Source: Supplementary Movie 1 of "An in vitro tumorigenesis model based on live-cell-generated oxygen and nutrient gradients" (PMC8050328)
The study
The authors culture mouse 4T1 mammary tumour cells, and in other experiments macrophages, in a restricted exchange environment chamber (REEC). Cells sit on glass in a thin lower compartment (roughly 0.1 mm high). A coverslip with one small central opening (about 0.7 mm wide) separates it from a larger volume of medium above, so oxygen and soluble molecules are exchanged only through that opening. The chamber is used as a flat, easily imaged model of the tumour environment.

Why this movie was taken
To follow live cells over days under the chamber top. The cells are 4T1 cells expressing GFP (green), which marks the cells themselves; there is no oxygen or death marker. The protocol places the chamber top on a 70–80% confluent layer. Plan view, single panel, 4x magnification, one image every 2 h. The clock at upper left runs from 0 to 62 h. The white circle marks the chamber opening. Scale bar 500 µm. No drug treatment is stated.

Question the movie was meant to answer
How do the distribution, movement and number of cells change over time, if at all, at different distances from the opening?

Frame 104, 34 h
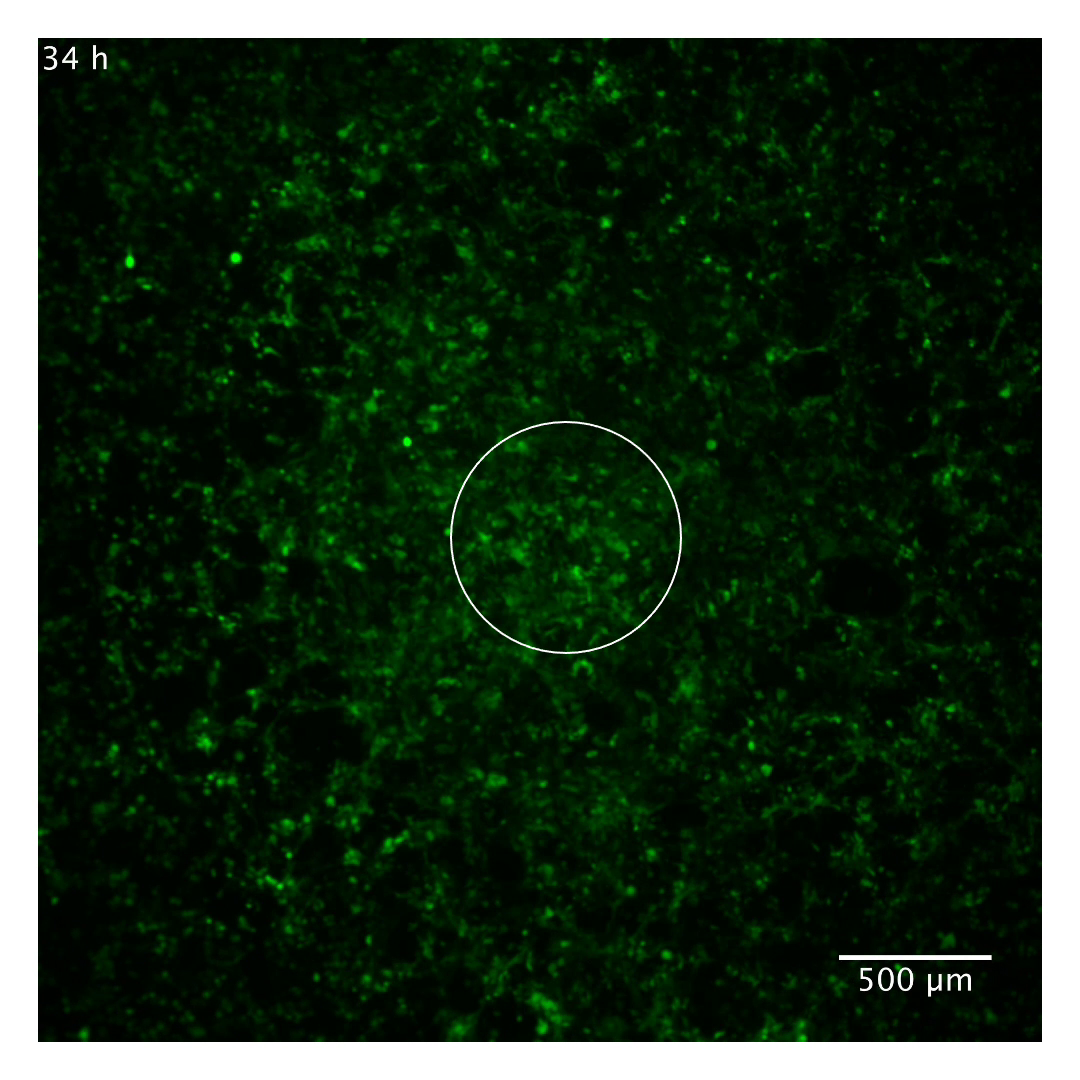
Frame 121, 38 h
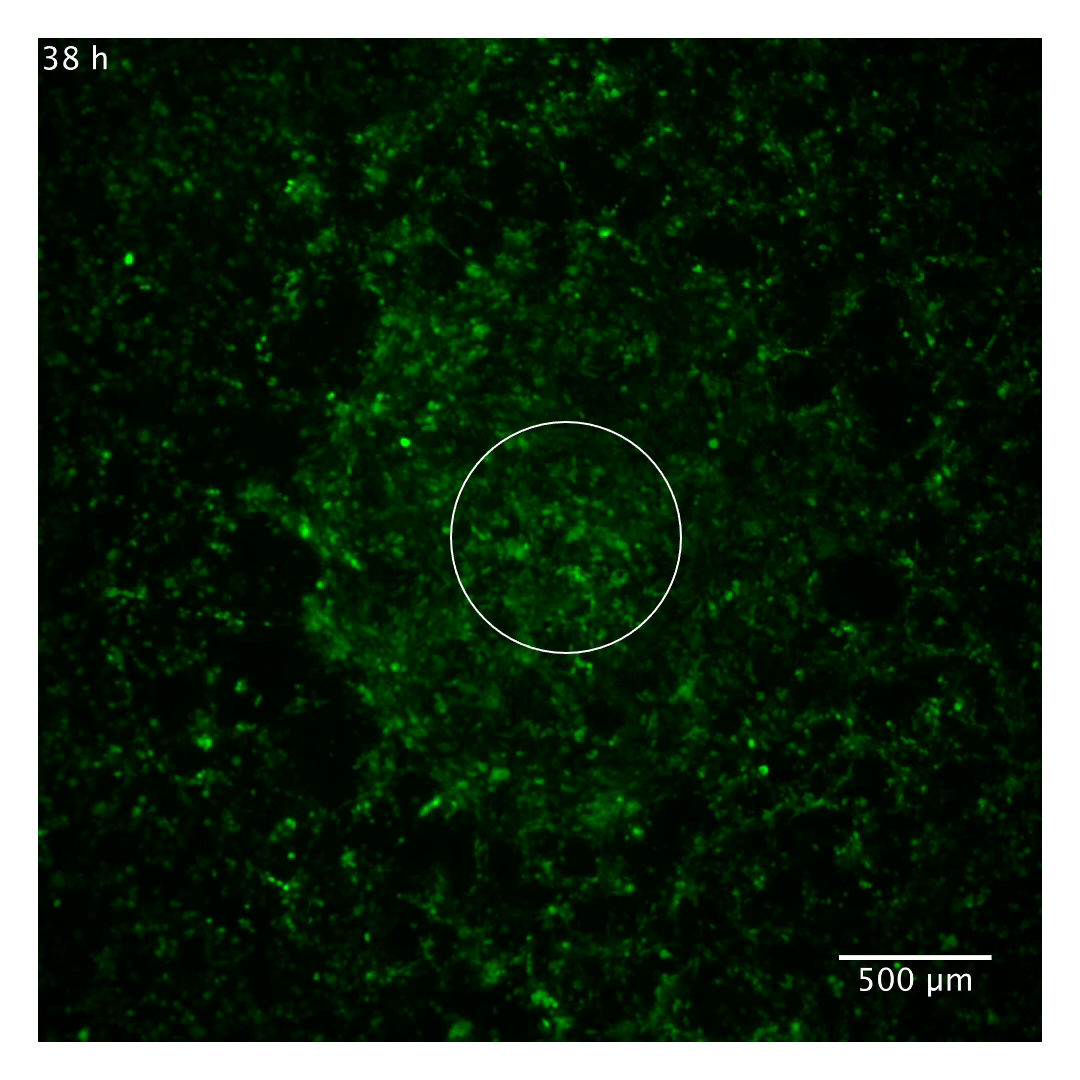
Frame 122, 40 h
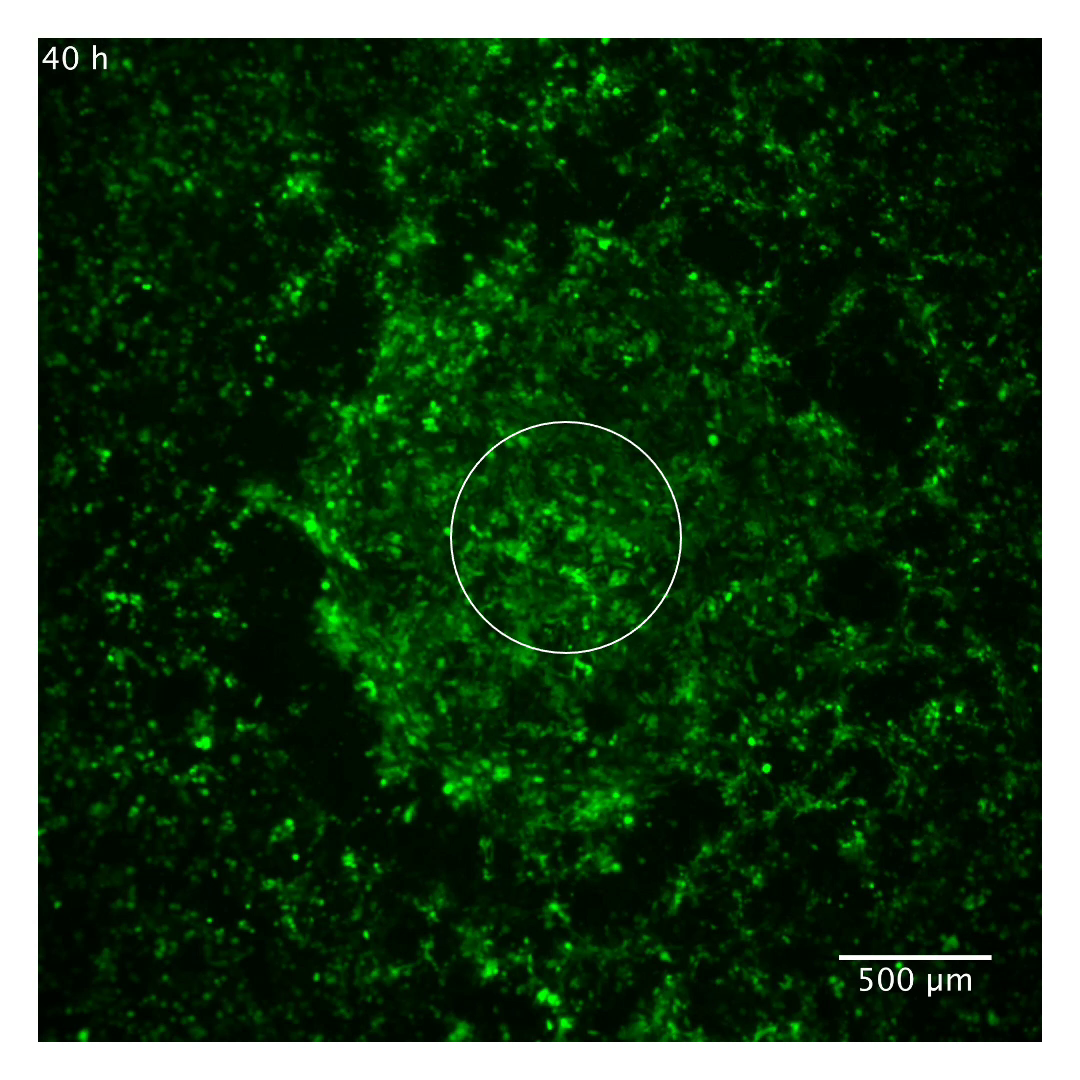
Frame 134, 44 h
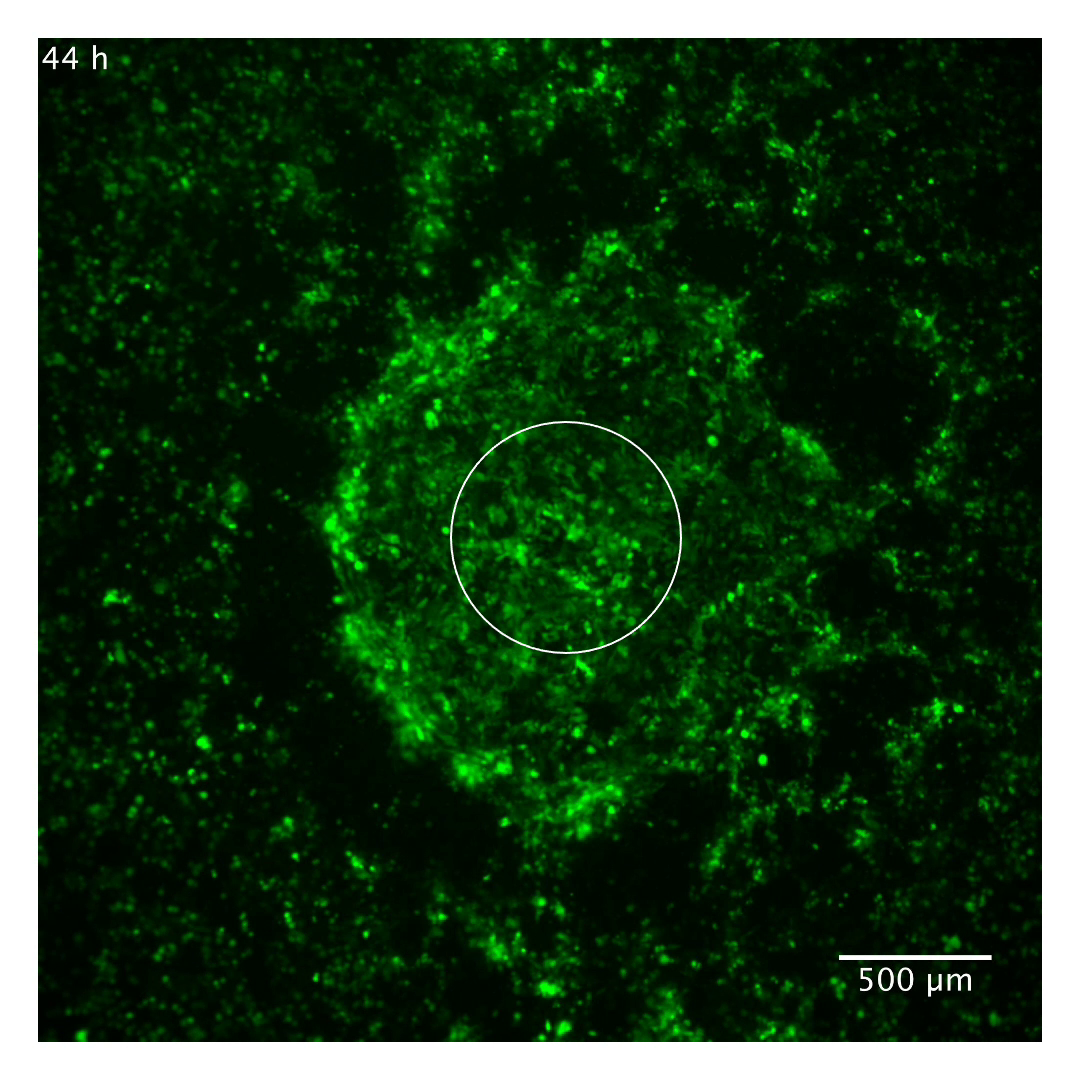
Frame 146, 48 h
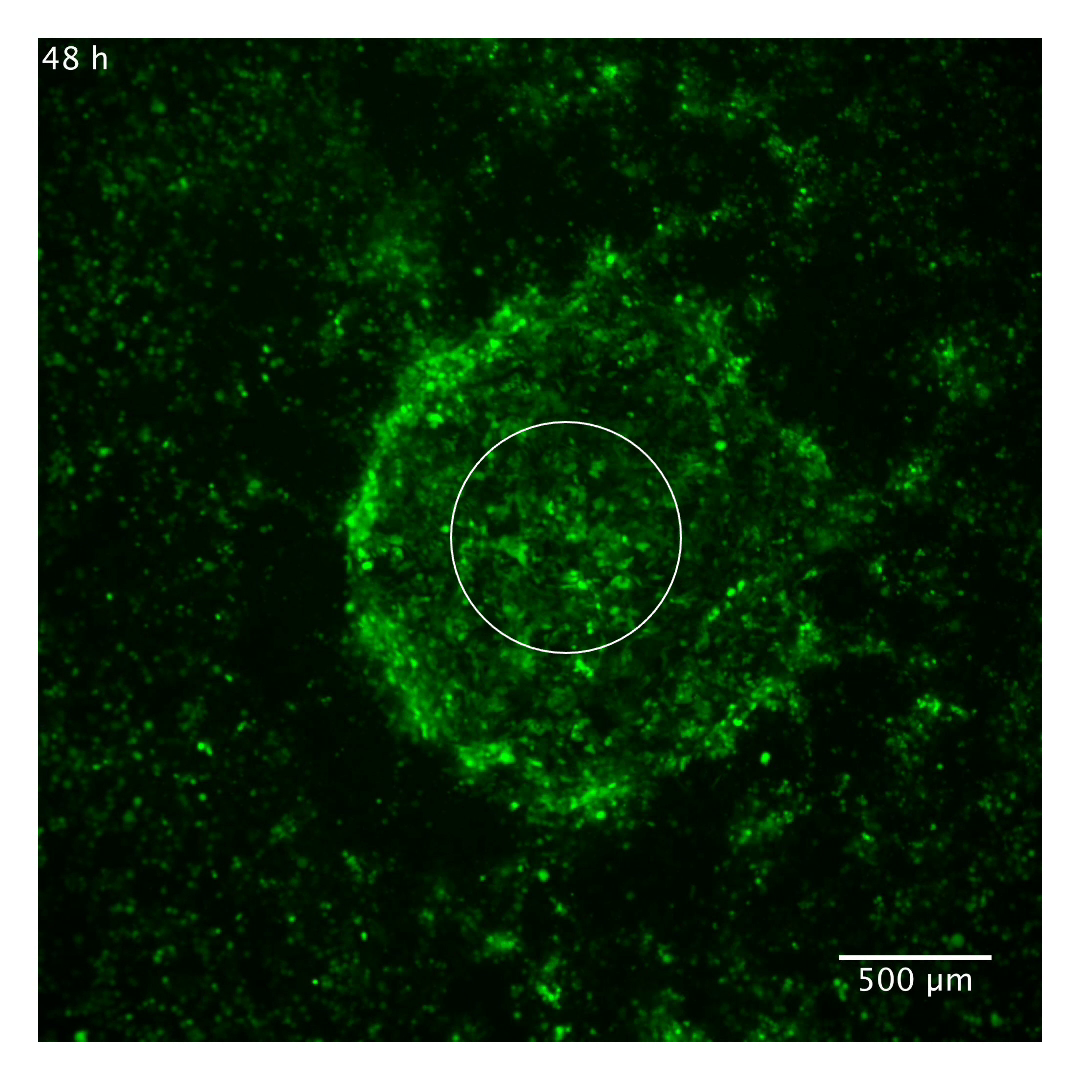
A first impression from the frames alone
The dense ring forms at a stagnation line where inward and outward flows of 4T1 cells meet. Seen: groups that began about 470-570 µm beyond the rim move inward by roughly 160-240 µm, while recognisable cells beneath and just outside the opening move outward by roughly 30-65 µm (30-62 h). GFP rises in the narrow band between them and not comparably at the centre. Known: simple crawling toward oxygen should bring cells toward the source, or stop them once supply suffices; it need not drive central cells outward. Inference: there may be a preferred distance from supply. Cells may crawl down an excess (high oxygen, crowding) from inside and up a deficit from outside. Alternatively, a growing centre may press against a contracting margin. The two models differ in whether the central cells are pushed or steer themselves.

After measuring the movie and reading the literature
Cells drift outward while others rush in
In one thin, oxygen-starved chamber with a single opening, tumour cells near the opening slowly drifted outward while cells farther away rushed inward; the two flows converged near a bright ring that the incoming cells almost alone can account for.

The limits come first. This is one chamber; no second gradient-forming movie exists, and division, polarity, force, oxygen and nuclei are not imaged. The flows are seen; their cause is inferred.

Tissue under and just outside the opening moves the "wrong" way. From 30 to 62 h it drifts outward about 55 µm, in 8/8 sectors and 16/16 intervals at r 200-580 µm, while tissue farther out moves inward at up to 18 µm per 2 h. Two-way tracking agrees: 47 of 49 features outward. The method finds no outward motion in null, blurred or inward-only synthetic frames.

Outward flow begins by about 8-10 h, after a brief inward phase and long before the inward surge at 32 h. Early on it is firm only outside the rim (45/48 tracks); beneath the opening it is weaker, and two of eight sectors move inward at r 200-380 µm. The flows converge near 770 µm for 22 h without making a ring.

The ring is essentially a product of the inward flow. Moving the 40-h fluorescence profile along measured velocities predicts a peak at 670 µm and contrast 2.11; 670 µm and 2.02 are observed. Without the outward flow the ring is only about 3% lower; without the inward flow it does not form. By sector the predicted position is within 40 µm in 8/8, though contrast is off by about a quarter in two, and outward flow adds up to 8%.

So a convergence line is real, but the ring usually peaks outside it (8/8 sectors at 40-52 h, 5/8 at 52-62 h). Nor is it a fixed distance: it moves from 768 to about 600 µm and at 40-52 h follows the local ring (r=0.92, n=8 sectors), a relation lost at 52-62 h. This disfavours a preferred distance; a moving preferred oxygen level is not excluded.

I favour growth pressure from the supplied centre meeting a retracting hypoxic sheet. Central dilation exceeds 1 %/h, yet feature density rises 14-31% in 12/12 settings, and the paper's central nuclear density doubles by day 2. Against this, the no-growth model fits ring contrast better, and early outward motion peaks near 500 µm, as a contractile annulus would give.

The paper reports inward migration and central proliferation. No outward flow or ring appears in the text read or Figs 1-5; supplementary figures were unavailable. Nuclei show no ring at 2-8 days, so the bright ring may be transient or partly stacking. Supplied-to-starved flow is known in spheroids (PMC7455028); opposed flows around one source are what is left as new, after a limited search.

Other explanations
1. Contractile hypoxic annulus pulling both sides toward itself: about 25%. For: 8-30 h displacement peaks at r~500 µm, not the centre, with convergence beyond 600; no-growth advection fits contrast. Against: inner feature density rises in 12/12 settings. Needs traction or division data.

2. Preferred distance from supply, cells steering from both sides (first reader): about 7%. For: convergence; outward motion 8/8 sectors. Against: zero line moves 768 to ~600 µm; at 40-52 h it spans 462-655 µm by sector and follows the local ring (r=0.92) and edge (r=0.78), n=8 sectors; 22 h of convergence at ~770 µm gave no ring. Counter-evidence: a preferred oxygen level, unlike a distance, could itself move as cells die, and at 52-62 h sector zero lines (529-853 µm) no longer follow the nearly uniform ring (650-670 µm). Oxygen was not imaged.

3. Active spreading or loosening of the centre: about 7%. For: early outward motion. Against: it continues after the ring closes and feature density rises.

4. Artefact of drift, magnification, focus or display: about 1% for the flow. Ring BRIGHTNESS may partly be stacking or rounding; widefield GFP cannot tell, and the first reader's refutation test (nuclear density) cannot be run on this movie.

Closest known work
Nearest opened: PMC7455028 (passages): in spheroids, proliferation where oxygen is high and death where it is low drive cell flow from supplied to starved zone (Dorie beads). Same direction relative to oxygen. Left as new: a 2D sheet around one source, with an opposing inward-moving hypoxic population and a measurable, moving convergence line.

PMC8050328 (source, opened): inward migration and central proliferation stated; no outward flow or velocity map found.

PMC8378850 (opened, passages): confined Dictyostelium form a dense ring in a self-made oxygen gradient, needing division plus aerotaxis; that ring travels toward oxygen, with no counterflow in the passages read.

PMC6208388 (opened, passages): confined MCF10A migrate to oxygen, unaffected by mitomycin; bears on the inward arm only.

PMC9667613 (opened, passages): breast tumour cells do the same.

PMC3510407 (abstract only): modelled hypercellular wave around necrosis in glioblastoma. PMC11285874 (abstract only): internal flows in confined aggregates.

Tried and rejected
Drift, magnification, blur, gain and white-circle bias as causes of outward motion: rejected. Equal contribution of both flows to ring height: rejected overall and by sector. Fixed preferred radius: disfavoured. Spot-count result rechecked under 12 settings: held in 12/12. Absolute brightness over time: not used. Repeat in Movie 2: not testable. A check script failed and was rerun as a check.

